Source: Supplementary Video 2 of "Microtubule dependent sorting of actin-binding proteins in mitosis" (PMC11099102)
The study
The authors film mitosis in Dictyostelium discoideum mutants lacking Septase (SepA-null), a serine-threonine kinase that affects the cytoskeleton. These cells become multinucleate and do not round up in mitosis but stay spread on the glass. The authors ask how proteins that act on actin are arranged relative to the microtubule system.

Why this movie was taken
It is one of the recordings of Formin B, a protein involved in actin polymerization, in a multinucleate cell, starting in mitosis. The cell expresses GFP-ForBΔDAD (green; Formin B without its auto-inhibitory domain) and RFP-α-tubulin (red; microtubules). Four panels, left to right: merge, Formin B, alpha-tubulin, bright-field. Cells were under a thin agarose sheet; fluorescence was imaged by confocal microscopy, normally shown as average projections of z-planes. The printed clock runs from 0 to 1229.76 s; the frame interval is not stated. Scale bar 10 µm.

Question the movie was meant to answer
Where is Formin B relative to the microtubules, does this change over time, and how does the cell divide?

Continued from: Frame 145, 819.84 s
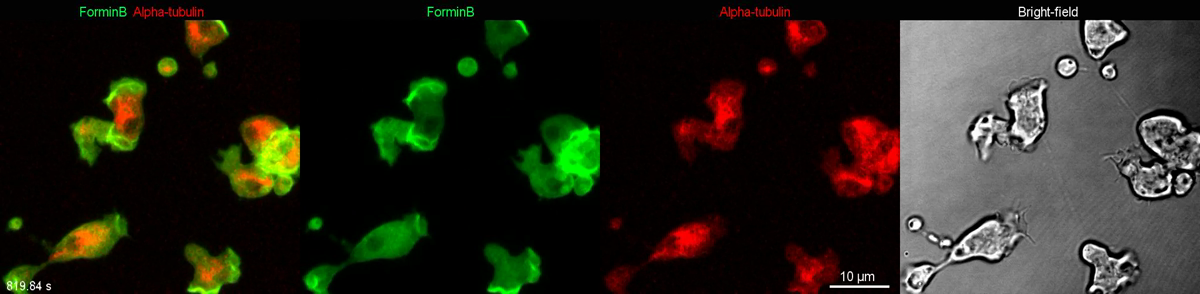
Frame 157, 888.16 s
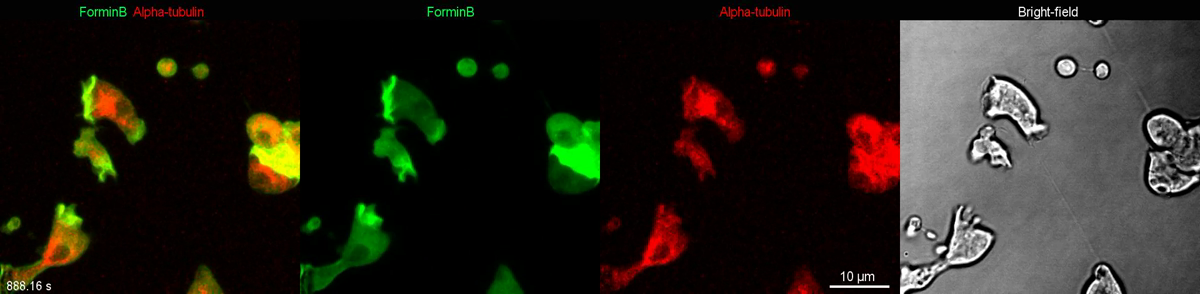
The daughters are now crawling and re-polarizing rather than dividing, and new Formin B fronts arise at sites that were previously quiet. The left daughter loses its old front by 854 s while a small Formin B-rich point appears on its flank. By 888 s that point has become a finger-like ruffle, the old end has retracted and the cell has turned. Its tail thickens and fills with tubulin, so my earlier view that it may be shedding cytoplasm now looks less likely.

The central cell concentrates Formin B along one flank, with a dense tubulin focus, probably its centrosome, between this front and the nucleus. The shed bud of the upper left piece, which had been touching it, moves off and forms its own Formin B front facing away. It is only weakly tubulin-positive, so this cut-off tail has kept the ability to polarize and crawl without an obvious aster.

In contrast, the right daughter withdraws its spiky lobe and rounds against the cluster. Very bright Formin B in the neighbour there may partly reflect cell thickness. The two fragments draw closer along their thread, probably through residual tension. Both upper bodies and both the central cell and bottom lobe still share their long bright-field threads.

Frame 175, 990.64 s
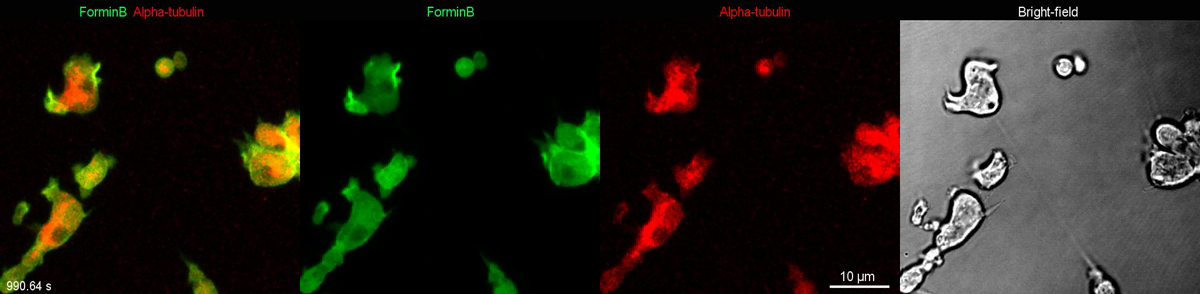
The daughters keep re-polarizing, and several strong Formin B fronts last only about one to two minutes. The central cell broadens its flank front by 922 s, with tubulin curving around the probable nucleus behind it. By 956 s that front breaks into separate protrusions, and by 990 s Formin B marks an arm on the old side and a new ruffle opposite, while tubulin stays dense centrally. Competition between actin-rich sites probably drives this switching.

The left daughter advances, then its ruffles fade to mostly diffuse Formin B. Its tail becomes beaded, still containing tubulin, perhaps through cortical tension, so shedding of cytoplasm remains possible. The smaller piece also loses its front; its scattered tubulin shows no clear aster.

The cluster's intense Formin B patch shrinks to about half its area by 956 s and remains only toward the side away from the open field, and fine spikes follow on the right daughter. The patch is broad rather than rim-like and was also bright for tubulin, so overlapping or thicker cell edges could explain much of it, as could a transient ruffle. The two fragments meet by 922 s but remain distinct, without visible fusion.

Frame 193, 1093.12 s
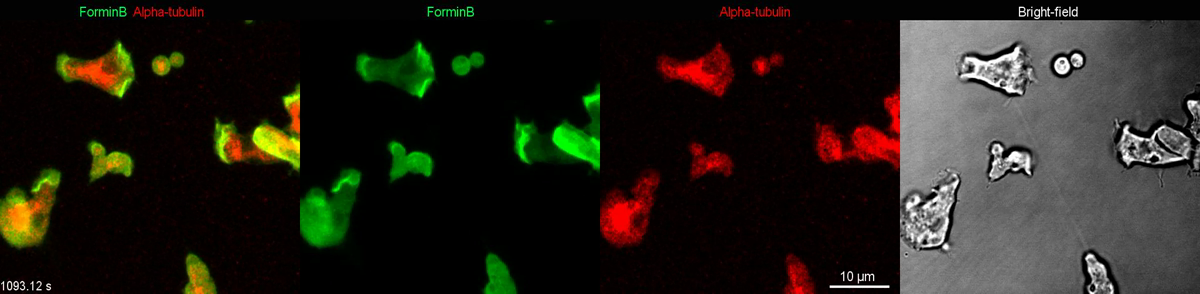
The daughters are now migrating with more persistent fronts. The central cell holds Formin B-rich ruffles at two opposite ends throughout and broadens the right-hand one. It stretches between them, but its tubulin remains one mass, so this looks like competing traction rather than another division. A fine bright-field thread still trails from it toward the bottom lobe.

The left daughter draws in its beaded tail by 1025 s and then spreads, making shedding of cytoplasm unlikely. By 1093 s it extends a lobe with a Formin B arc near its outer end. Tubulin fills the lobe up to this arc, while its densest focus, probably the centrosome, stays beside the nucleus. The tiny nearby piece is no longer distinct by 1059 s, so fusion or overlap is possible.

One cluster cell crawls outward behind a Formin B-rich cup, leaving its body dim. Its compact neighbour brightens almost throughout, perhaps partly from thickness or overlap. The two round fragments keep diffuse Formin B without fronts.

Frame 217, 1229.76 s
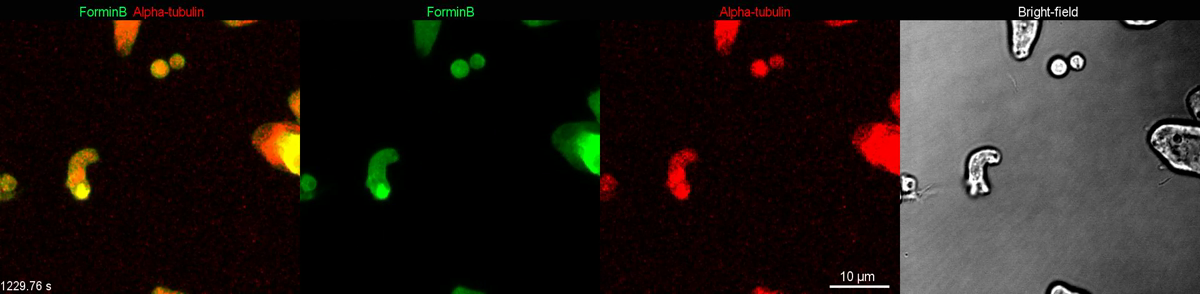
The daughters resolve their competing fronts and disperse as separate crawling cells. The central cell keeps Formin B at two ends until 1161 s, but the upper front then leads. By 1195 s the opposite end is a smooth rear with diffuse Formin B, so an established front can become a tail within about 34 s. Its thread toward the bottom lobe is no longer visible by 1161 s. The left daughter's leading lobe likewise becomes a tail with retraction fibres as the cell leaves. A small round body reappears beside that tail, favouring my overlap alternative over fusion if it is the tiny piece lost earlier.

The smaller piece has no clear aster, yet it bends and concentrates Formin B at one end from 1161 s. By 1230 s this is a compact spot also bright for tubulin, so folding or thickness probably contributes. The outward-crawling cluster cell loses its Formin B front and retracts. The two round fragments stay inert. Thus Formin B, aster-linked in mitosis, ends up marking transient cortical activity.

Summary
The multinucleate cell begins in mitosis, with six asters occupying Formin B-rich lobes around a Formin B-poor centre. Asters probably condition the nearby cortex to protrude, leaving the cortex between them to furrow. Formin B spreads from broad patches over the centrosomes (0 s) into ruffles within the same lobes (34–102 s). Clefts deepen from the margin, while gaps open inside the thin central cytoplasm and merge (34–205 s), so the centre is cut away and the pieces lie in a ring by 273 s.

Two pieces at first keep two asters each. The lower splits in stages into three bodies (about 410–615 s), and the upper left sheds its tail (about 615 s) and then divides (683–786 s), as their ends crawl apart behind Formin B-rich fronts. Traction probably does much of this late severing, perhaps with myosin II, which is not labelled. Fine bright-field tethers outlast the visible necks, one until at least 1127 s. The daughters then repolarize repeatedly and disperse by 1230 s.

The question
The movie answers the localization question partly and the division question fairly clearly. Formin B surrounds the asters at 0 s, at about twice the signal of the central cytoplasm, shifts to ruffles in aster-occupied lobes by 102 s, and later marks changing fronts, often with tubulin behind (512 and 751 s). It is sparse in clefts and bridges, though former furrow borders can regain it. Formin B therefore does not simply coat microtubules. The cell divides by marginal clefts plus internal gaps (34–273 s), then by stretching and severing bridges (444–786 s). Averaged projections, thickness and the ΔDAD construct leave its exact cortical position and native regulation uncertain. In the study's Supplementary Video 3, Formin B areas accompany four asters as they change position, which supports a link to the asters, but nothing here shows that microtubules recruit it directly.

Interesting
First, gaps open inside the cell from 34 s, some beside an intact outer rim; one grows from about 1.5 to 30 µm² by 171 s. Furrowing may start within thin cytoplasm, as in the expanding central ring furrow described in another multinucleate Dictyostelium cell (PMC9016623). I am moderately sure of the gaps, less so that they are true holes. A membrane dye, z-stacks and labelled myosin II and cortexillin would test this.

Second, pieces with two asters divide minutes after the first cuts, between opposed fronts, and the lower one gives three bodies. Traction may rescue incomplete cytokinesis but cut without regard to nuclei. The splitting is clear; its cause and the nuclear content are not. Labelled nuclei would establish ploidy, and reducing adhesion or inhibiting Arp2/3 or myosin II would separate the forces.

Third, pieces without a clear aster still concentrate Formin B at edges (376–444 s). One is the upper left piece's shed tail, which crawls and forms its own front (854–922 s). Formin B polarity may not need a local centrosome. I am moderately sure, because fine microtubules or thickness could mislead. Centrosome and actin markers, a volume marker, and nocodazole treatment or laser-cut fragments would test it.

